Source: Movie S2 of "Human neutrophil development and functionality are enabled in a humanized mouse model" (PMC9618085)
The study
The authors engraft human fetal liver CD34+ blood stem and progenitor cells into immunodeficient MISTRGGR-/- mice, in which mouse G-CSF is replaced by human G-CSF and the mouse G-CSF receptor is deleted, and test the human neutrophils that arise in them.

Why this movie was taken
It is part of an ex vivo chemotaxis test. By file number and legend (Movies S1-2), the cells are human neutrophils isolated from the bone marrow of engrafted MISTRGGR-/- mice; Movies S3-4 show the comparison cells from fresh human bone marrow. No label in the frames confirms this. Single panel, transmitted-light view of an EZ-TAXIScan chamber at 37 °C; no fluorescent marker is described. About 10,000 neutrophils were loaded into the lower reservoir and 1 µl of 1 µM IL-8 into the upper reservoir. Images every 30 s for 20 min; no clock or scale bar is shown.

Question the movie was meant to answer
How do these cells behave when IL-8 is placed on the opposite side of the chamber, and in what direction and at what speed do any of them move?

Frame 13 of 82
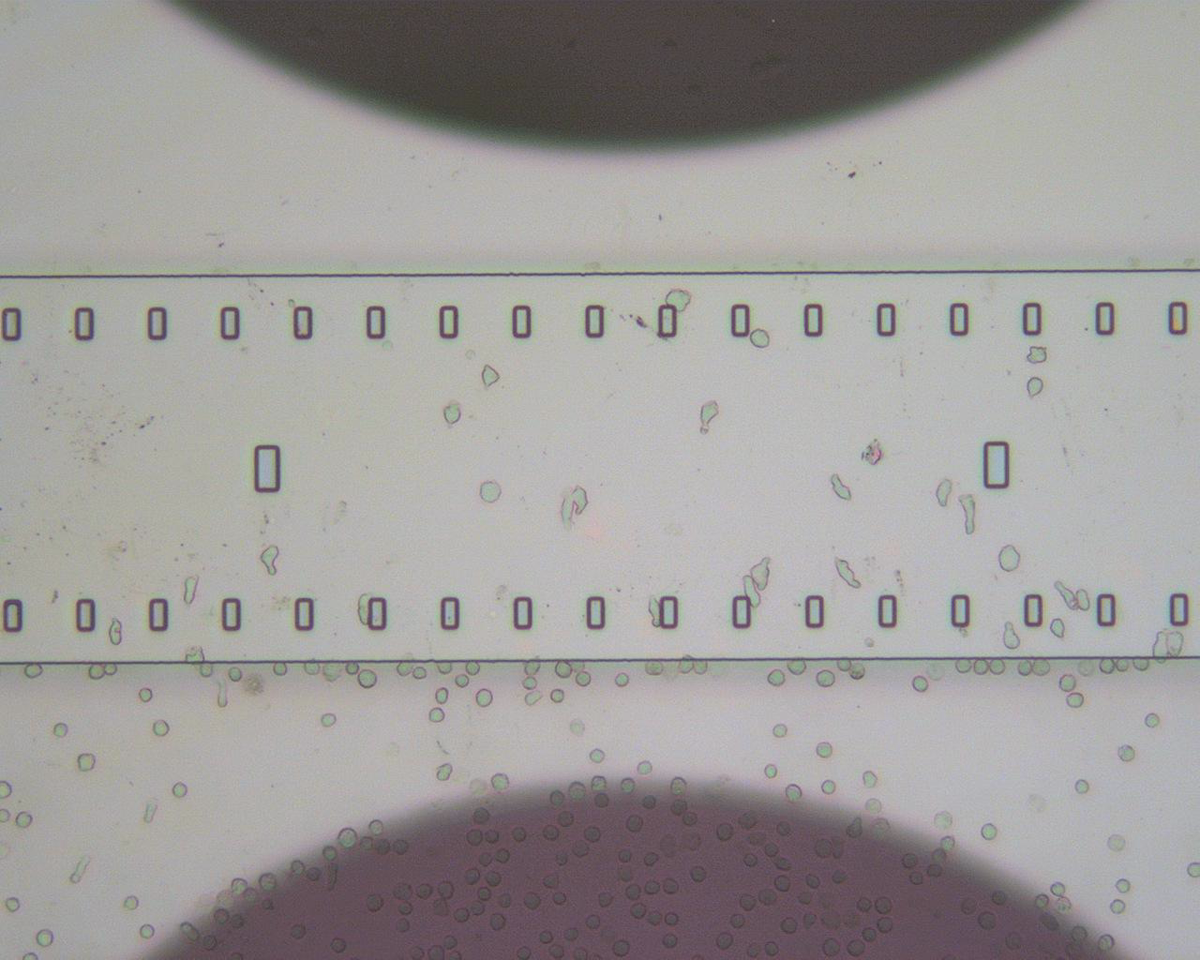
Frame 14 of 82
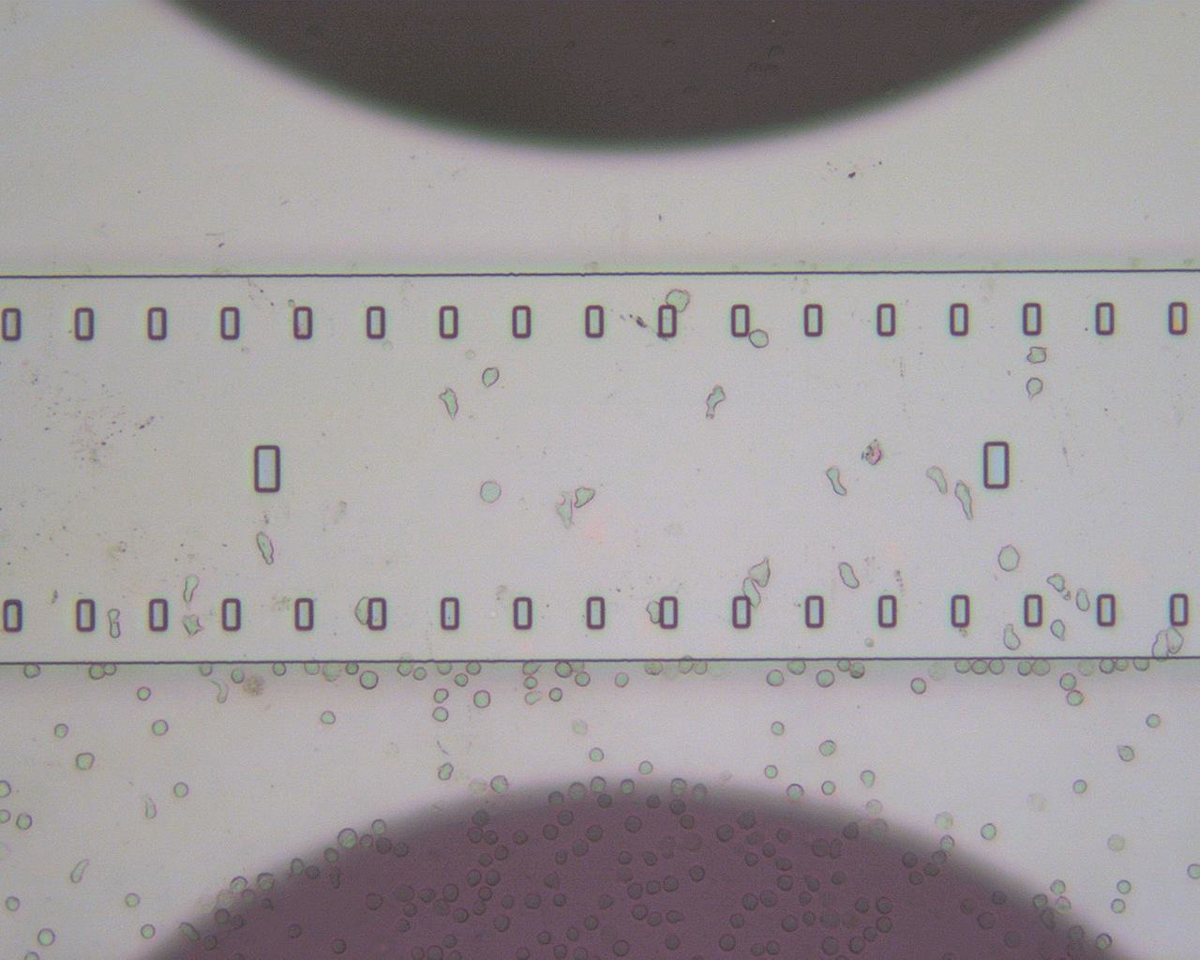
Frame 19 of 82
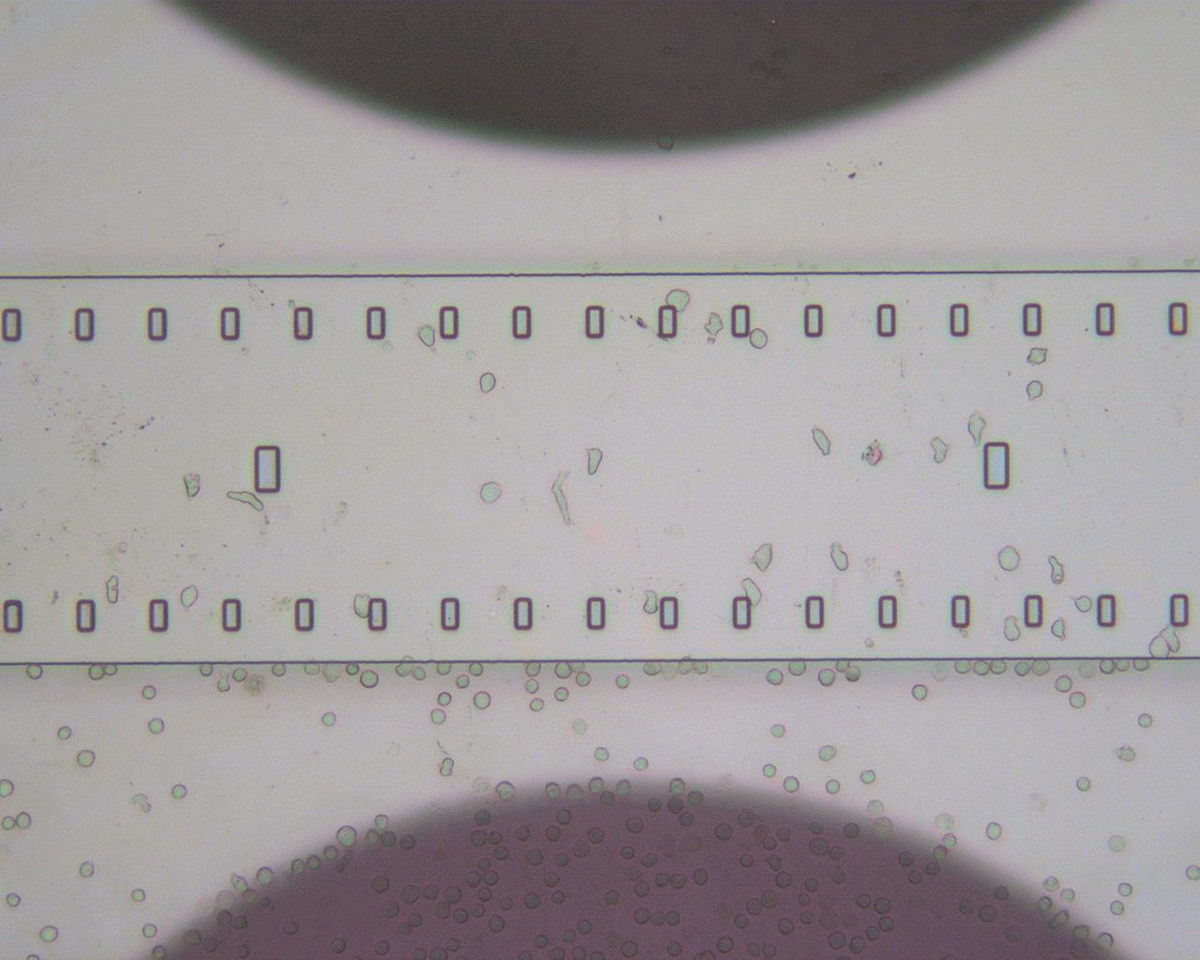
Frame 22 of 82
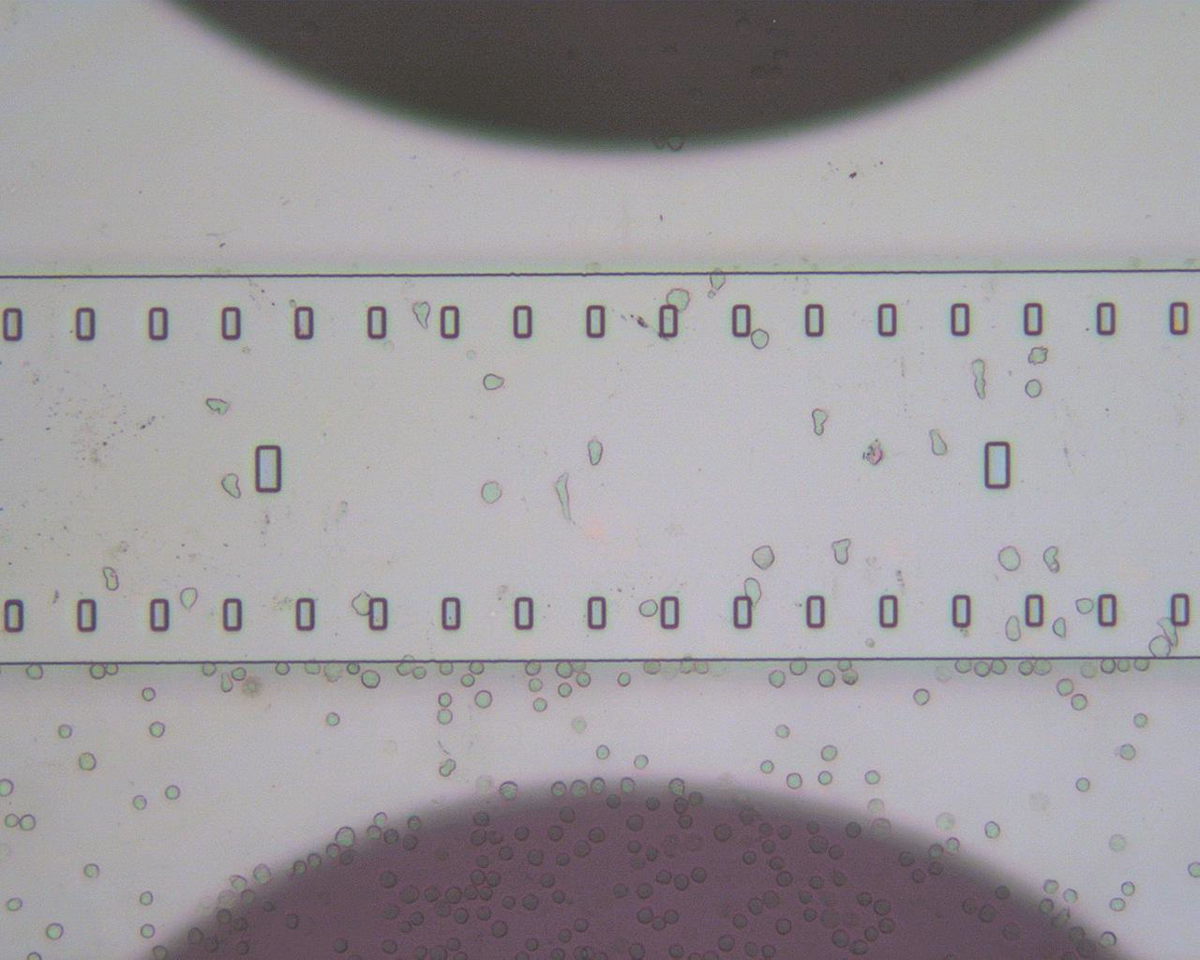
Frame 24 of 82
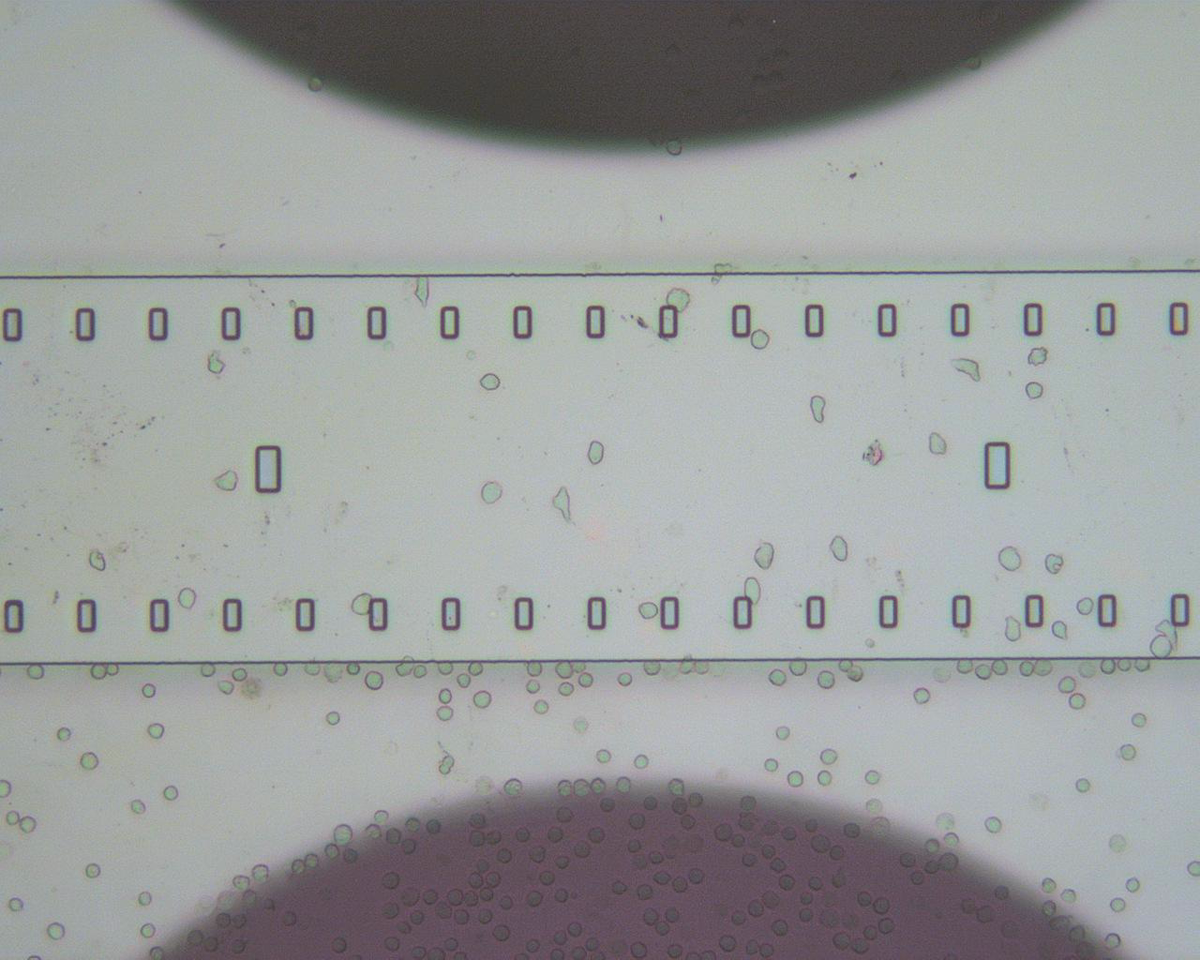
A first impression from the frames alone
The last neutrophil to enter is the fastest and is quick at both constrictions. In the frames, one cell gets through the entrance within about a minute, overtakes an earlier entrant and crosses the terrace in about 7 min (about 37 µm/min if the terrace is 260 µm). Its body then clears the far lip within about 30 s. The two leaders made about 20 µm/min, and the first needed more than a minute to clear the same kind of edge. Another cell straddled the entrance for over 2 min and fell back. My inference is that one trait, such as a softer or more lobed nucleus, stronger contractility, lower adhesion or higher CXCR2, makes this cell fast in the open and at both edges. This is one cell, so it may be the tail of a continuous distribution or a sign of a distinct mature subset.

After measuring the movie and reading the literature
One fast neutrophil moves at normal human speed
One human neutrophil from a humanized mouse crosses the chamber nearly twice as fast as its neighbours, at a pace common among fresh human bone-marrow neutrophils, and the movies cannot show that the trait making it fast also speeds it over the chamber edges.

The one test that would decide the reader's claim, both edges and open speed in the same cell, cannot be run: tracking follows two cells through both edges in four movies, neither from a humanized mouse. What follows is narrower.

The fast cell is real. It goes from the entry line in frame 13 to the far line in frame 27, about 260 µm in 7 min, at 36 µm/min upward with directness 0.96. It is 1 of 11 upward movers in this movie; the next best peaks at 24. Still neighbours and debris rule out flow.

It was not simply quick at the edges. A dark cell, probably the same one, had pressed against the entry edge for about 2 min before crossing. The far-edge hop takes 29 s against 64 s for two leaders, but the cell then sits on that edge for the last 7 min, as both leaders do. Relative to approach speed it crosses at 0.73; the leaders at 0.71 and 1.07. So for this cell, speed alone accounts for the short hop. The overtaken cell entered about as quickly and then nearly stopped.

I cannot extend that to all cells. Humanized-mouse cells slow more at the far edge than human-marrow cells (median ratio 0.46, n=12, v 0.88, n=17, p=0.014). Six of ten slower ones took over 200 s, all in Movie S1, while both fast cells tracked there took 29 s. That leans toward the reader's idea. However, edge speed against independently measured early speed is weak: rho 0.38 (n=8) in mouse-derived cells, 0.15 (n=15) in human ones, 0.40 pooled (p=0.06). The shared trait is unproven, not refuted.

The other movies put the speed in context. Three of 40 moving tracks from the humanized-mouse movies reach 34 µm/min, against 27 of 75 from human marrow; 7 of 75 match or beat this cell. A two-group model is not preferred, with little power. Cell area and midline time do not explain speed.

The paper reports the slower mean (Fig. 3E) and plots scattered tracks, two of them far-travelling (Fig. S3E). Figs. 4 and S4 show early stages and few CD10+ cells in this marrow, so uneven maturity is a plausible cause, untested here. The nearest paper opened, PMC10309577, ties nuclear lobes to confined speed; no nucleus is visible here. Conclusion: a real fast cell and a known kind of heterogeneity. Live nuclear and CD101/CD10 staining with faster imaging would settle the rest.

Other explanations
1. One trait speeding both open and edge transit: about 15%. For: 2 of 2 fast cells tracked cross the far lip in 29 s while 6 of 10 slower mouse-derived cells take over 200 s; mouse-human lip difference p=0.014; nuclear lobularity speeds narrow-channel passage (PMC10309577). Against: this cell's speed-corrected lip ratio equals a leader's; within-group correlations are weak; the overtaken cell entered quickly and then stalled. Not excluded: n is small.
2. Discrete mature subset: about 12%. For: 3 of 40 tracks at 34-40 above a sparse gap (one at 29) and rare CD10+ cells in this marrow. Against: two-component mixture not preferred (BIC 272.0 v 272.3 linear; 31.1 v 42.1 log), with little power.
3. Contaminating mouse neutrophil or other leukocyte: about 7%. For: compact, grainy look; mouse Ly6G+ cells are present in this marrow. Against: area 206 µm2 is near human-marrow medians 211-214; the two S1 fast cells are 242 and 276. No marker.
4. Smaller cells less squeezed: about 5%. Area-speed rho +0.23 (p=0.15, mouse-derived), -0.06 (human). Against.
5. Better gradient for late entry: about 5%. Midline speed against frame: rho -0.23, -0.30, 0.15, -0.03 in S2, S1, S3, S4. In S2 best speed and its frame do correlate (rho 0.65, p=0.03, n=11), which is in favour.
6. Local flow, tracking error or splice: under 2% each. Neighbours and debris stay, steps vary, track checked by eye.
Rivals 1-3 overlap with the best explanation, so figures do not sum to 100.

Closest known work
Nearest: PMC10309577 (opened). Human neutrophils with more than two nuclear lobes cross narrow channels faster than those with one or two. Same: between-cell variation in confined speed. Differs: nucleus imaged, 6 to 2 µm channels, sorted blood cells.
PMC9630475 (opened): EZ-TAXIScan of human neutrophils to fMLF, C5a, IL-8, individual velocities for fMLF; slow infected cells have a uropod retraction defect. No lip measurement. It cites van Grinsven 2019 (only its title seen), on efficient migration of immature neutrophils, which speaks against maturity as the cause.
PMC5361430 (opened): fewer newborn neutrophils migrate to IL-8, and less far, than adult ones; agarose assay.
PMC12478129 (opened): later humanized mouse, same IL-8 EZ-TAXIScan test, mean speed comparable with human; no single-cell or lip analysis.
Left as new: only that 3 of 40 moving tracks reach common human-marrow speed, and that mouse-derived cells in these movies slow more at the far lip (n=12 v 17).

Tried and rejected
Could not be run: both lips in one mouse-derived cell (0 tracked; 2 human), nuclear or marker staining.
Did not separate fast cells: cell area, midline time, two-component mixture for S1+S2 (the human log-speed mixture does favour two, BIC 65.7 v 61.6).
Against my reading: mouse-human lip ratio differs (0.46 v 0.88, p=0.014); late approach speed against ratio in human cells rho -0.52 (p=0.03), but that ratio has speed in its denominator and is biased negative; with independent early speed it vanishes (rho -0.08, p=0.79). Entry-lip speed does follow open speed (human rho 0.93, p=0.003, n=7; mouse n=3), with no relation after correction (human ratio rho 0.36, p=0.43): compatible with kinematics but also with a shared trait.
Limits: 30 s sampling; tracks, not proven unique cells, although no mouse-derived track continues another by a gap test; tracks fragment in crowds; nearly still cells were not counted; movie-level n is 2 v 2.

